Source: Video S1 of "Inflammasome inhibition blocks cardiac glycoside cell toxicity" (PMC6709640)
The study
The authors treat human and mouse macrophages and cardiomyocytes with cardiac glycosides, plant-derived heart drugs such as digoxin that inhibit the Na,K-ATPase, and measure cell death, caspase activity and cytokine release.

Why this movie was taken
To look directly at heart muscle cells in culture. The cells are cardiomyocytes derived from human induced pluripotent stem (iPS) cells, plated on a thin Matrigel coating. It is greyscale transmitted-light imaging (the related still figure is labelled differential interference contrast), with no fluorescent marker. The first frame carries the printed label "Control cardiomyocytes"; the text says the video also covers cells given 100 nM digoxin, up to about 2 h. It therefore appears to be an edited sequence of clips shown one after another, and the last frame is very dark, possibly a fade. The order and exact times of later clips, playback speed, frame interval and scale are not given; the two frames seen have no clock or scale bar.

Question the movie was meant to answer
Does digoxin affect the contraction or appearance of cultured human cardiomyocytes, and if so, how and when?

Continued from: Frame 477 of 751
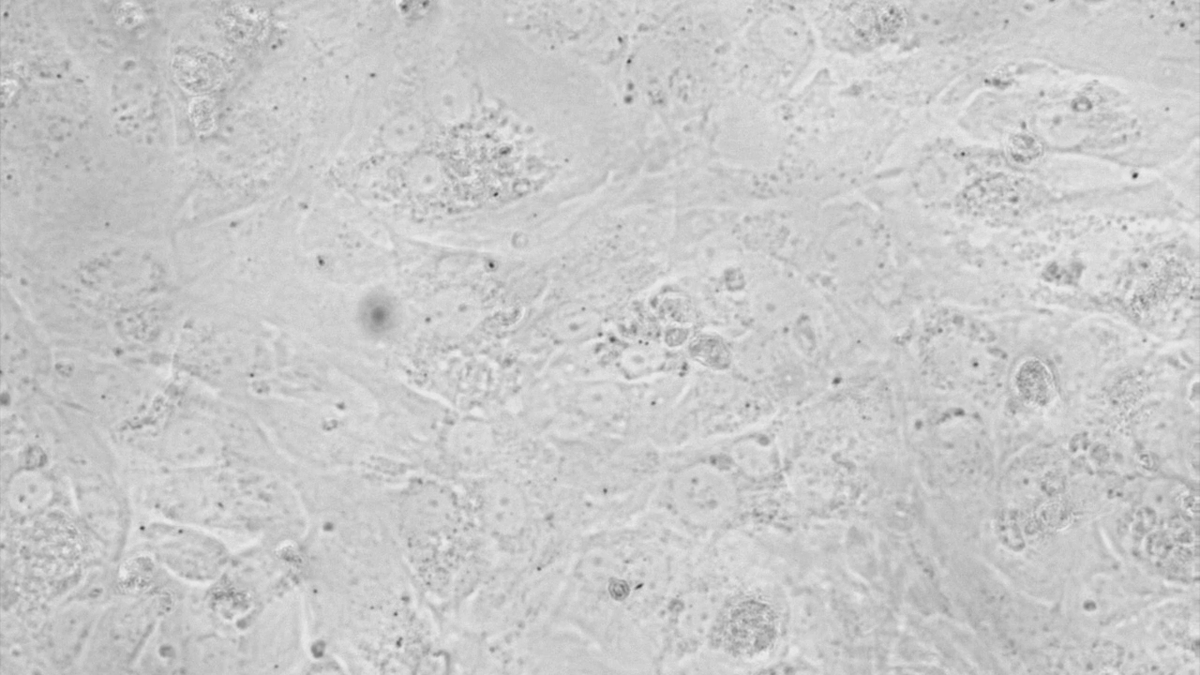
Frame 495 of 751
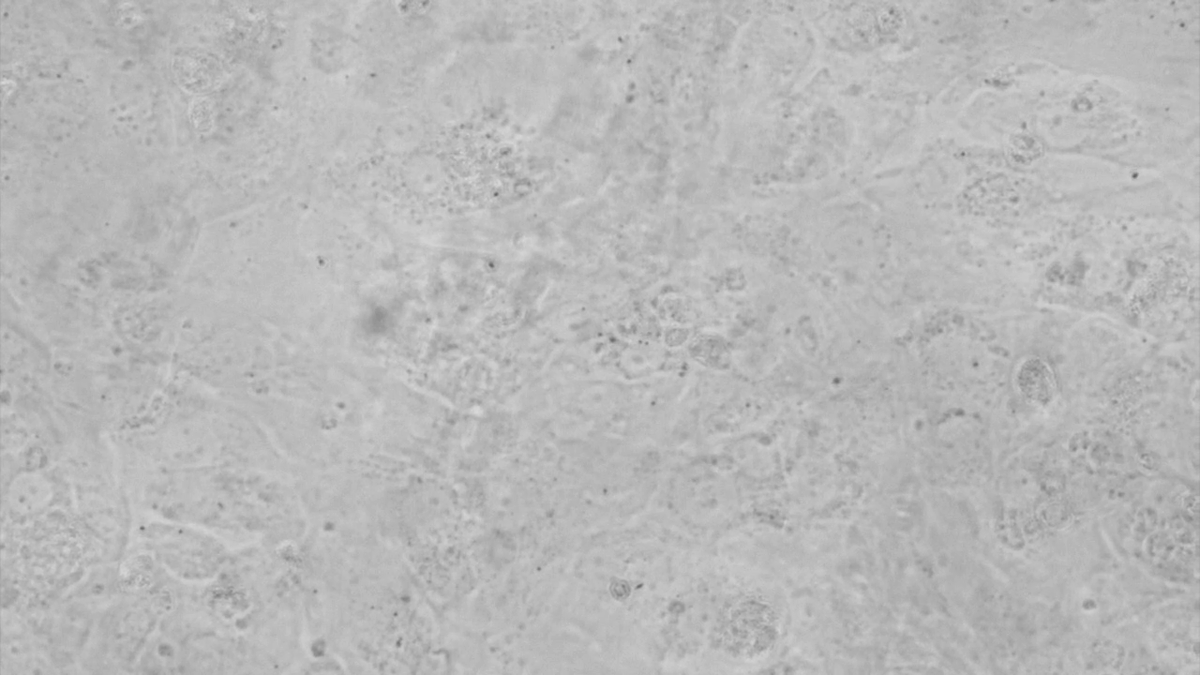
The digoxin-treated cardiomyocytes at the labelled 15 minutes are still shifting in small patches when this clip ends. In the few clean frames left, only about a tenth of the sheet moves measurably: cells at one margin go on swinging back inward, and the oval body eases back too. No rest of the whole sheet is reached.

From about frame 483 the sheet loses contrast while dark, blurred textures appear among the cells. This is a dissolve into another clip: the original granular cells and oval body stay in place beneath the new pattern, so the cells are neither fading nor becoming granular.

In this clip, then, 15 minutes of digoxin goes with disordered, unsynchronised contraction but no visible gross damage. Pump inhibition and calcium loading would explain it, though ions are not seen and this field was not filmed before the drug.

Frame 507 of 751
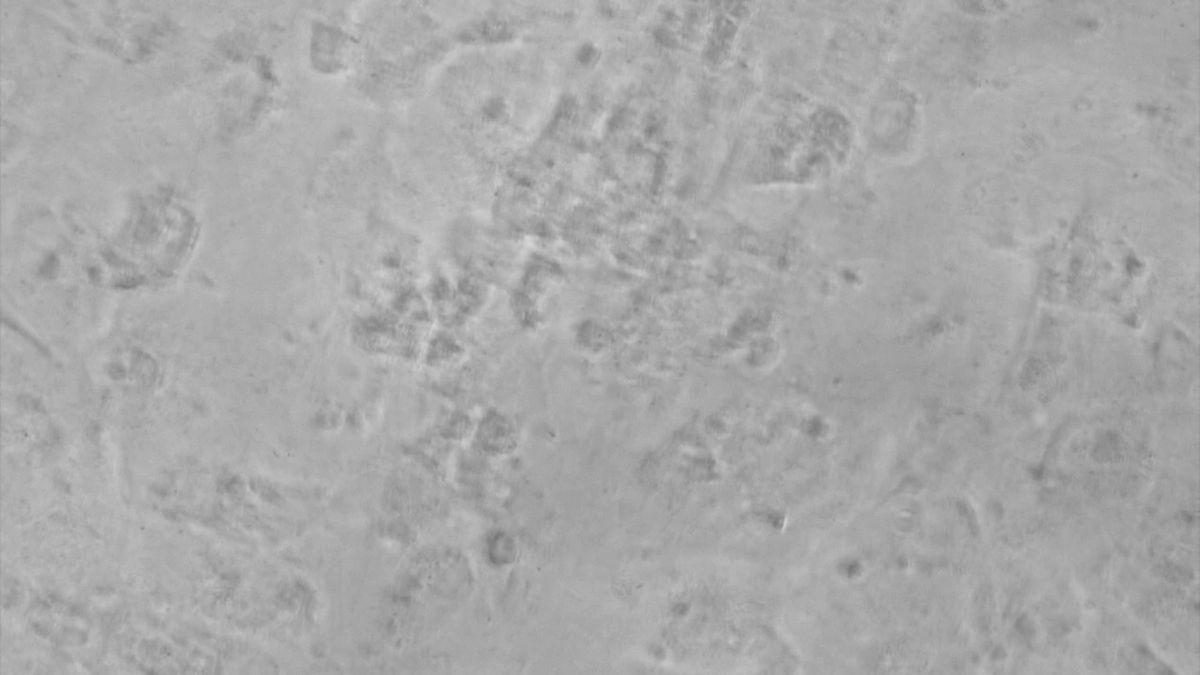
The dissolve now resolves into another field, where the cardiomyocytes look less like an even sheet. Dark, lumpy material and rounded bodies pile up in a central aggregate, while smooth areas around it hold scattered, poorly defined granular cells, and few clear oval nuclei remain visible. The earlier cells only fade beneath it, so no cell is seen to round up or clump.

No label has appeared yet. Following the 15-minute clip, this is probably a longer digoxin exposure, in which case sustained sodium and calcium loading could drive hypercontraction, swelling or death and leave such clumps. A naturally thicker or debris-rich area, or a higher focal plane, would look similar.

One dark patch at the aggregate's edge looks compact in frame 495 and resolves into several bodies by about 501. Local pulling is possible, but the blending of two clips prevents a reliable reading. Beating must be judged from the clean frames that follow.

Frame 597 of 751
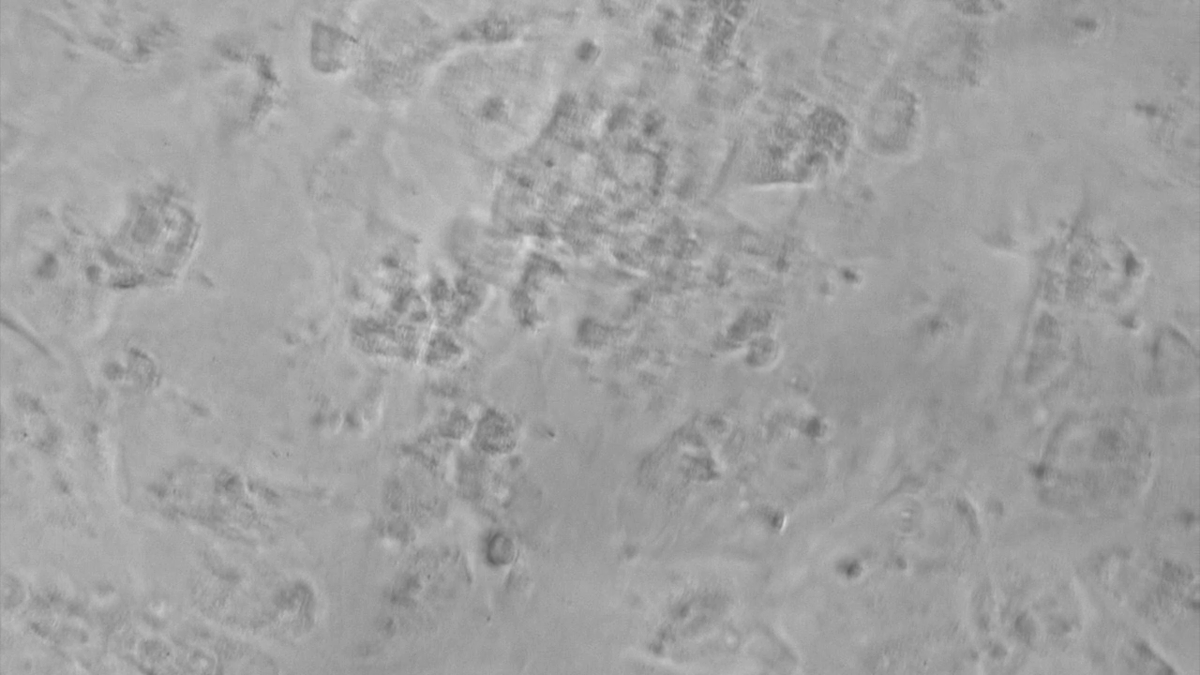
The cardiomyocytes, now labelled 2 h post-digoxin, quiver. The label confirms my guess of a longer exposure. Once the dissolve clears at about frame 513, the aggregate and several cells around it jerk back and forth by small amounts, each in its own time. A granular cell just beyond the aggregate's lower edge is the most regular, reaching extremes near frames 525, 541, 561, 575 and 595, or every 14–20 frames. A small dark body above the aggregate is also jostled repeatedly, while a cell toward one margin barely moves. No sheet-wide beat or pause appears.

If this clip plays at ordinary video speed, the fastest cells cycle about twice a second. Rapid, local, unsynchronised pulling resembles fibrillation. Calcium overload with repeated spontaneous release is a plausible driver. Complete arrest from depolarisation is ruled out for these cells, because myofibrils are still shortening.

The lumpy aggregate and rounded bodies could be injured, hypercontracted cells, but they are present from the start of this different field, so the movie does not show digoxin producing them. No cell visibly blebs, bursts or detaches.

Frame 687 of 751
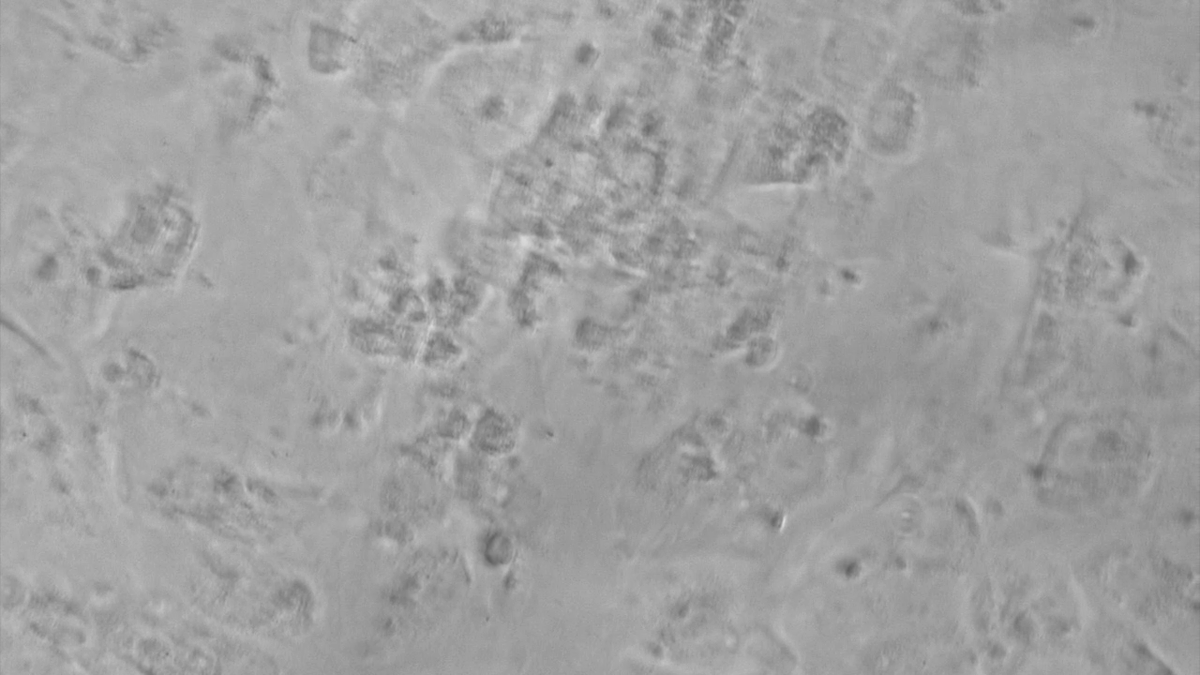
The cardiomyocytes at the labelled 2 h of digoxin keep quivering out of step. The granular cell below the aggregate cycles on, with extremes near frames 609, 627, 645, 665 and 683. The straight-edged cell beside the aggregate behaves differently: it jumps near frame 603, holds the shifted position until about 630, then lets go. The aggregate itself twitches by smaller amounts, and the round body below it moves less than these cells, as if carried by its surroundings.

Quick cycling in one cell beside a sustained pull in another means each has its own excitation or calcium-release pattern, and neither takes over the sheet. The held pull could be a prolonged calcium rise, a brief contracture, or tension from a neighbour. Movement within the aggregate implies that at least some cells in or next to it remain alive and contractile, so it is not simply a dead clump. No cell newly rounds, blebs or detaches, and the clumped appearance does not visibly progress on this timescale.

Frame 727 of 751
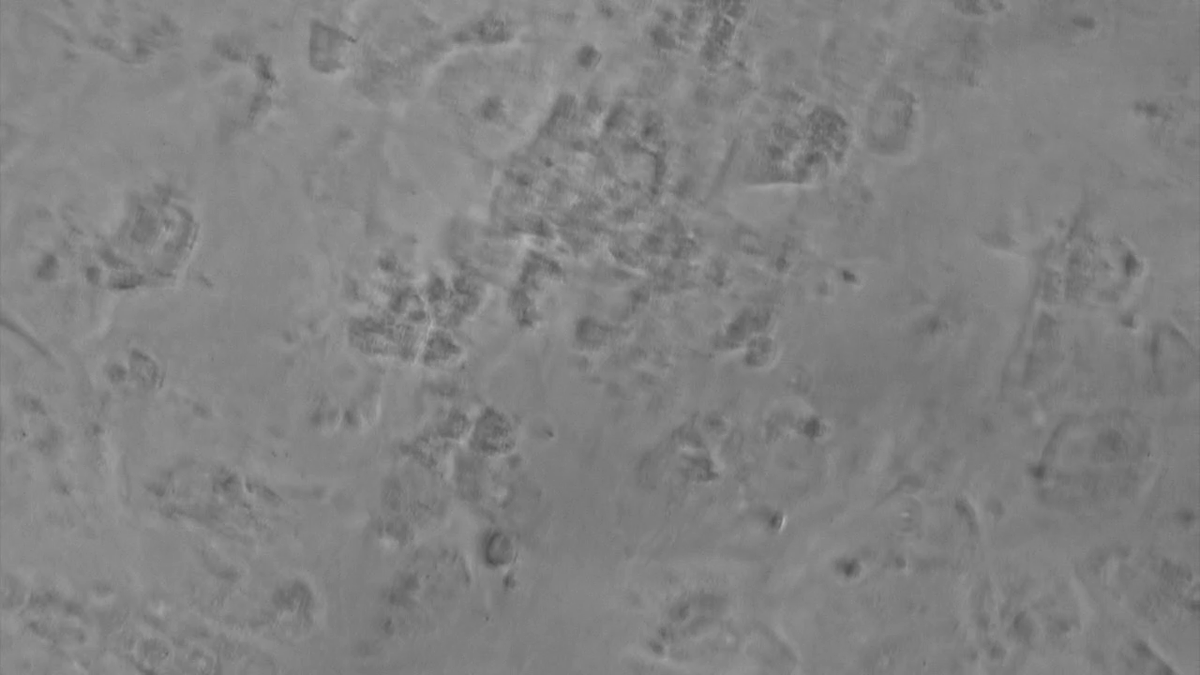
The cardiomyocytes at the labelled 2 h of digoxin continue their unsynchronised quivering up to the start of the fade. The granular cell below the aggregate reaches extremes near frames 697 and 711 and again near 727, and the straight-edged cell, free of any long hold here, twitches near 695 and 711. The aggregate shifts by smaller amounts, while the round body below it and a cell toward one margin are comparatively still. Two cells coinciding once or twice is not a shared beat, since most of the field does not join them.

The even darkening from about frame 723 is the movie fading out, not a change in the cells. Across the clean 2 h views, about seven seconds at ordinary video speed, the sheet never shows a common onset or a common rest. Persistent calcium release in overloaded cells would account for this, but it is not imaged. No new blebbing, rupture or detachment is visible, so the disturbed contraction is not reshaping the cells within seconds.

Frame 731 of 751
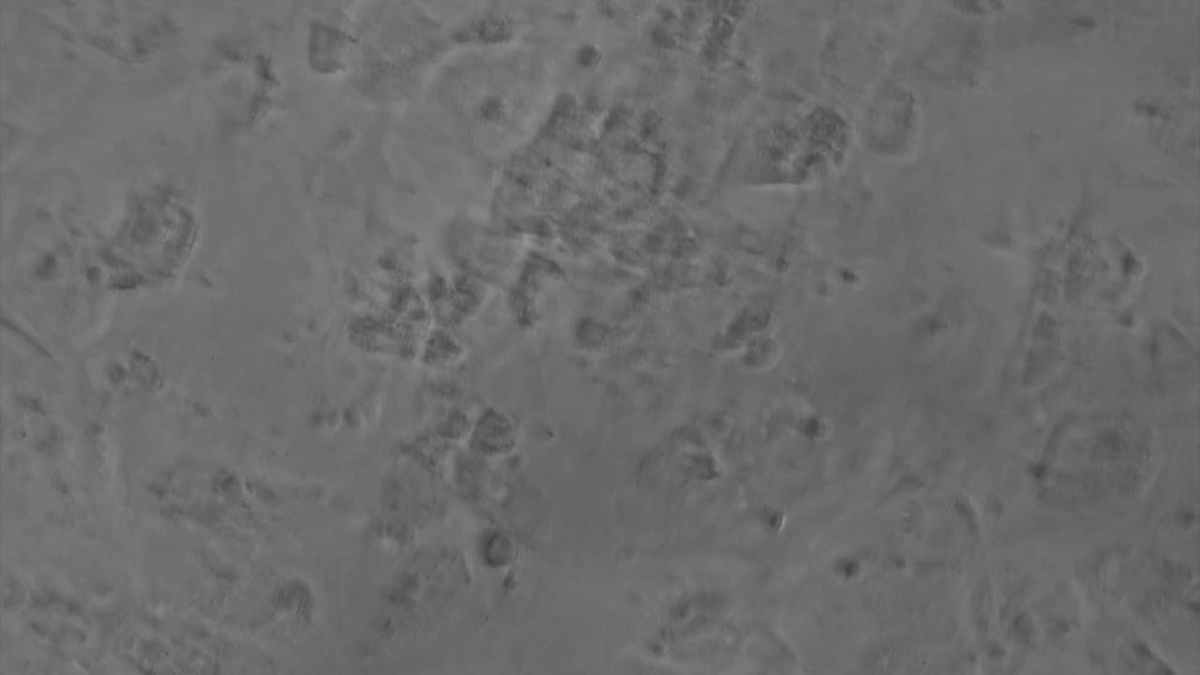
The cardiomyocytes at the labelled 2 h of digoxin keep moving as the image dims. Over these four frames the granular cell below the aggregate springs back from its pull, part of the aggregate shifts with it, and the straight-edged cell edges the other way; the round body below the aggregate hardly changes. The fade lowers brightness evenly and does not displace one cell against another, so this is still local shortening and release. Fainter cell edges near the margins, in contrast, are explained by the dimming.

At ordinary video speed this is under a fifth of a second, so it adds nothing about rate. It does show that the myofibrils are still working, and no cell rounds or ruptures.

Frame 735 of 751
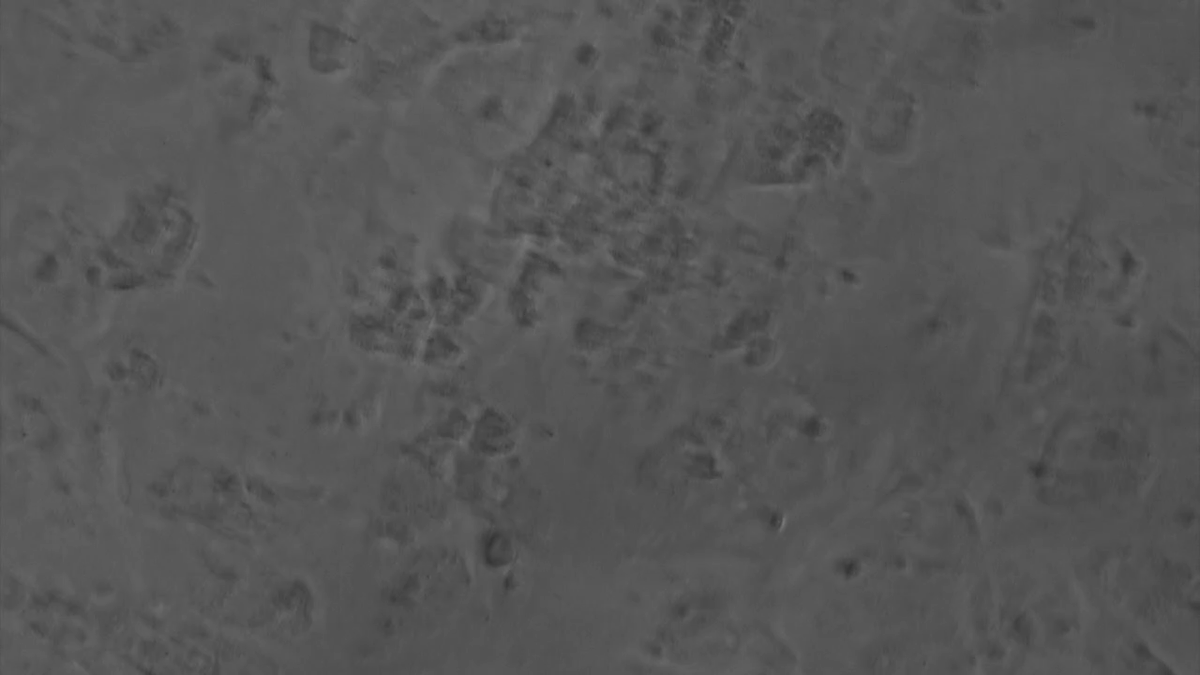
The cardiomyocytes at the labelled 2 h of digoxin still twitch locally under the fade. The granular cell below the aggregate completes its release, the straight-edged cell is drawn further in the direction it was already moving, and the small dark body above the aggregate is pulled sharply to a new position. The round body below stays nearly put. These different movements at one moment again mean that separate cells are contracting and relaxing on their own schedules.

The uniform loss of light flattens fine cytoplasmic texture, so it cannot be read as granules dispersing or cells thinning. At ordinary video speed this is under a fifth of a second, too brief to time a cycle, and nothing abrupt such as rupture or detachment happens.

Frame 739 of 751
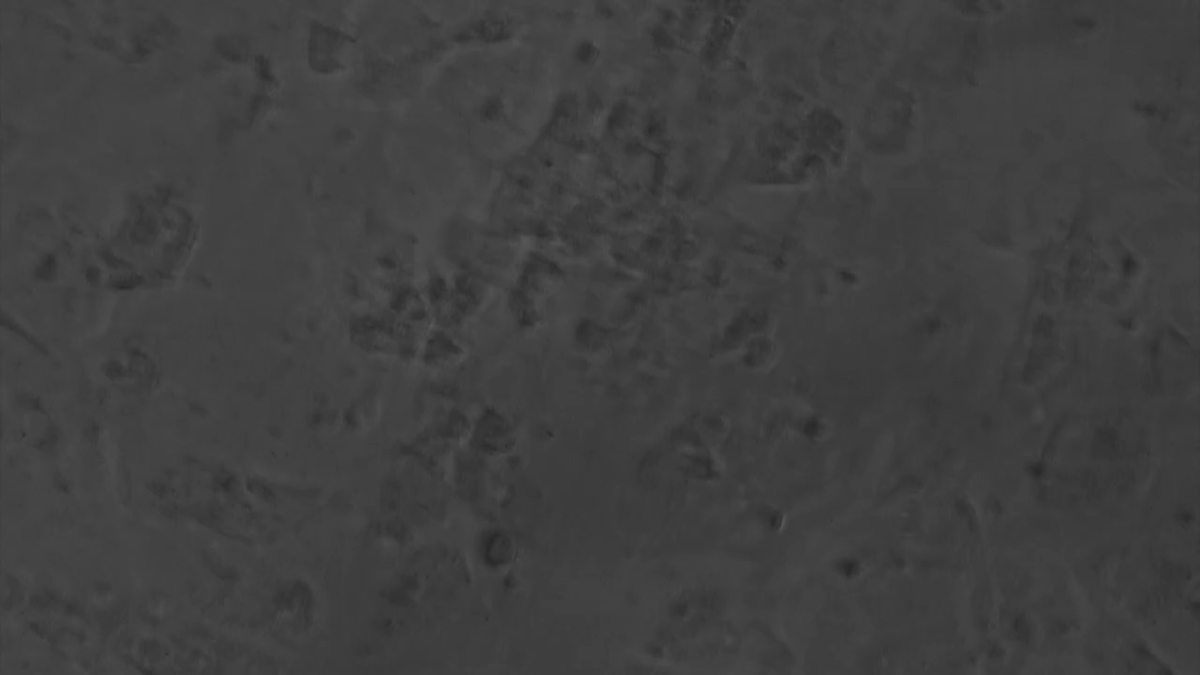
The cardiomyocytes at the labelled 2 h of digoxin go on contracting out of step while the closing fade dims everything evenly. The granular cell below the aggregate reverses and begins a new pull, part of the aggregate springs back, and the straight-edged cell keeps creeping in one direction. The round body below them hardly moves. A fresh pull beside a release is what uncoordinated local activity looks like at this short scale.

This also tells against two states that prolonged pump block could produce: these cells are not all depolarised into silence, nor all locked in fixed contracture. What triggers each pull, local calcium release or independent action potentials, cannot be told in transmitted light; calcium or voltage imaging of one field before and after digoxin could separate them.

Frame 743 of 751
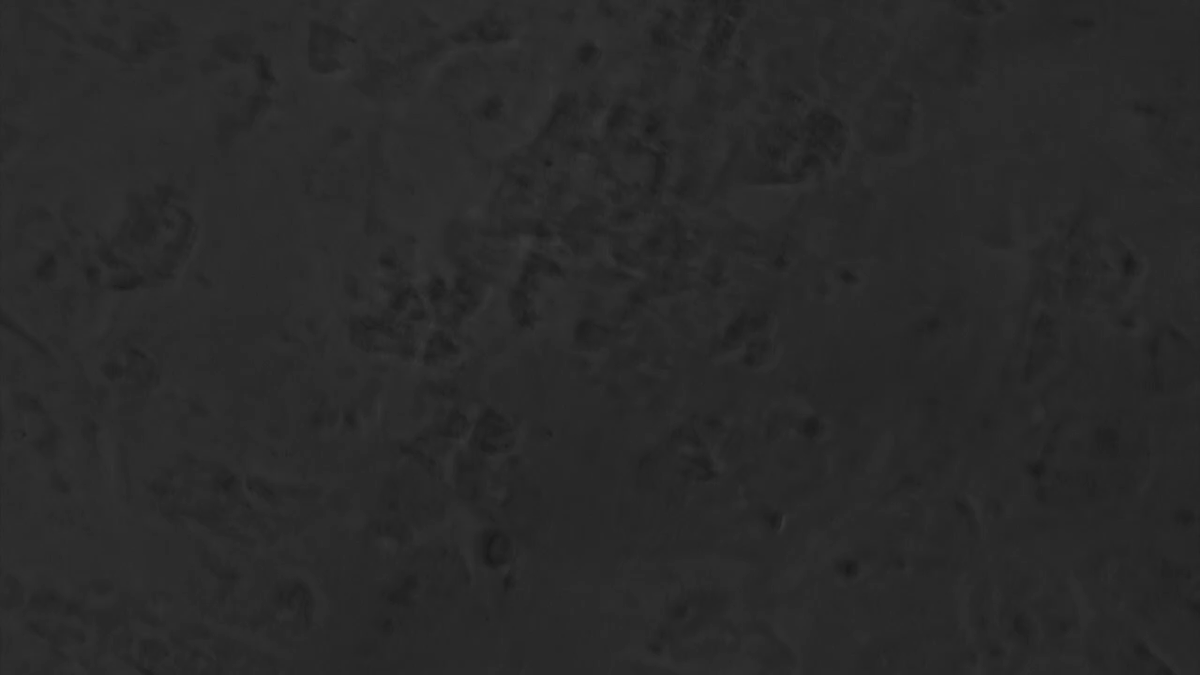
The cardiomyocytes at the labelled 2 h of digoxin are still faintly in motion as the image nearly disappears. The granular cell below the aggregate carries on with its new pull, the small dark body above the aggregate turns back, and the straight-edged cell moves slightly further; the round body and the thin, flat cells toward one margin stay almost still. Outlines fade with the closing dimming, which should not be read as cells thinning or losing their edges.

What remains at the end is an attached culture whose cells keep twitching separately, neither beating together nor arrested. Pump block and calcium overload are the likely reason, but that is a guess, and the clumped look cannot be assigned to digoxin because this field was never shown before the drug.

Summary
Cardiomyocytes beat when depolarisation admits calcium, the sarcoplasmic reticulum releases more and myofibrils shorten; calcium removal then relaxes them. The Na,K-ATPase maintains the sodium gradient that drives sodium–calcium exchange, so digoxin should raise cell calcium. In other work it increases contraction amplitude in human iPS-derived cardiomyocytes, and in adult heart drugs that raise calcium can cause spontaneous release between beats and arrhythmic behaviour (PMC7357169). Here neither ions nor voltage are visible.

Untreated cells (frames 31–241) form a thin, attached sheet that rests, then contracts almost everywhere at once, starting near frame 87 and again near frame 217. The first beat peaks near 105 and has almost fully recoiled by 133; the second repeats its pattern of pull. After a dissolve, a different field labelled 15 minutes of digoxin (clear from about 273 to 481) is still spread and joined, but cell-sized patches pull and release on their own schedules and the sheet is never wholly at rest. A third field, labelled 2 h (clear from about 513 to 721, then fading), contains a lumpy aggregate, rounded bodies and fewer distinct nuclei. Its cells quiver locally and out of step into the fade. No cell visibly rounds, bursts or detaches in any clip.

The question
The movie indicates that digoxin affects contraction. Control cells show coordinated beats separated by a long quiet pause, about 130 frames from onset to onset. By 15 minutes this has given way to unsynchronised contraction, with repeats about 30–55 frames apart. At 2 h it is a fibrillation-like quiver, in which the most regular cell cycles every 14–20 frames. The culture is not arrested at either time. These movements are a small fraction of a nuclear width, so they are easily missed by eye in widely spaced frames.

The limits are that each label shows a different field and that there is no vehicle control at matched times. Playback speed is unknown and the 2 h clip repeats frames differently from the others, so its tempo may not be directly comparable; the loss of synchrony does not depend on speed. For appearance, cells at 15 minutes resemble controls, while the 2 h culture looks more clumped. That could be injury, or local density and focus. The mechanism is not tested.

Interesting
First, the two control beats pull each part of the sheet in nearly the same direction and by the same amount, while a long ridge barely moves (frames 85–133 and 217–237). Fixed attachments and well-coupled cells would explain this. I am confident of the shared onset, less so of its basis; voltage imaging with a gap-junction blocker would test it.

Second, under digoxin, movements match only within about a cell's width (frames 273–481 and 513–721). Spontaneous calcium release in each cell, weakened gap-junction coupling, or many competing pacemakers could do this. I am confident that synchrony is absent, but not which cause applies; calcium and voltage imaging of one field before and after the drug, with sodium–calcium exchanger block, would separate them.

Third, at 2 h one cell cycles quickly while another beside the aggregate holds a shifted position from about frame 603 to 630. This could be a prolonged calcium rise, brief contracture or passive tension; my confidence is low. Single-cell calcium imaging would tell, and washout would test whether shared beating returns.

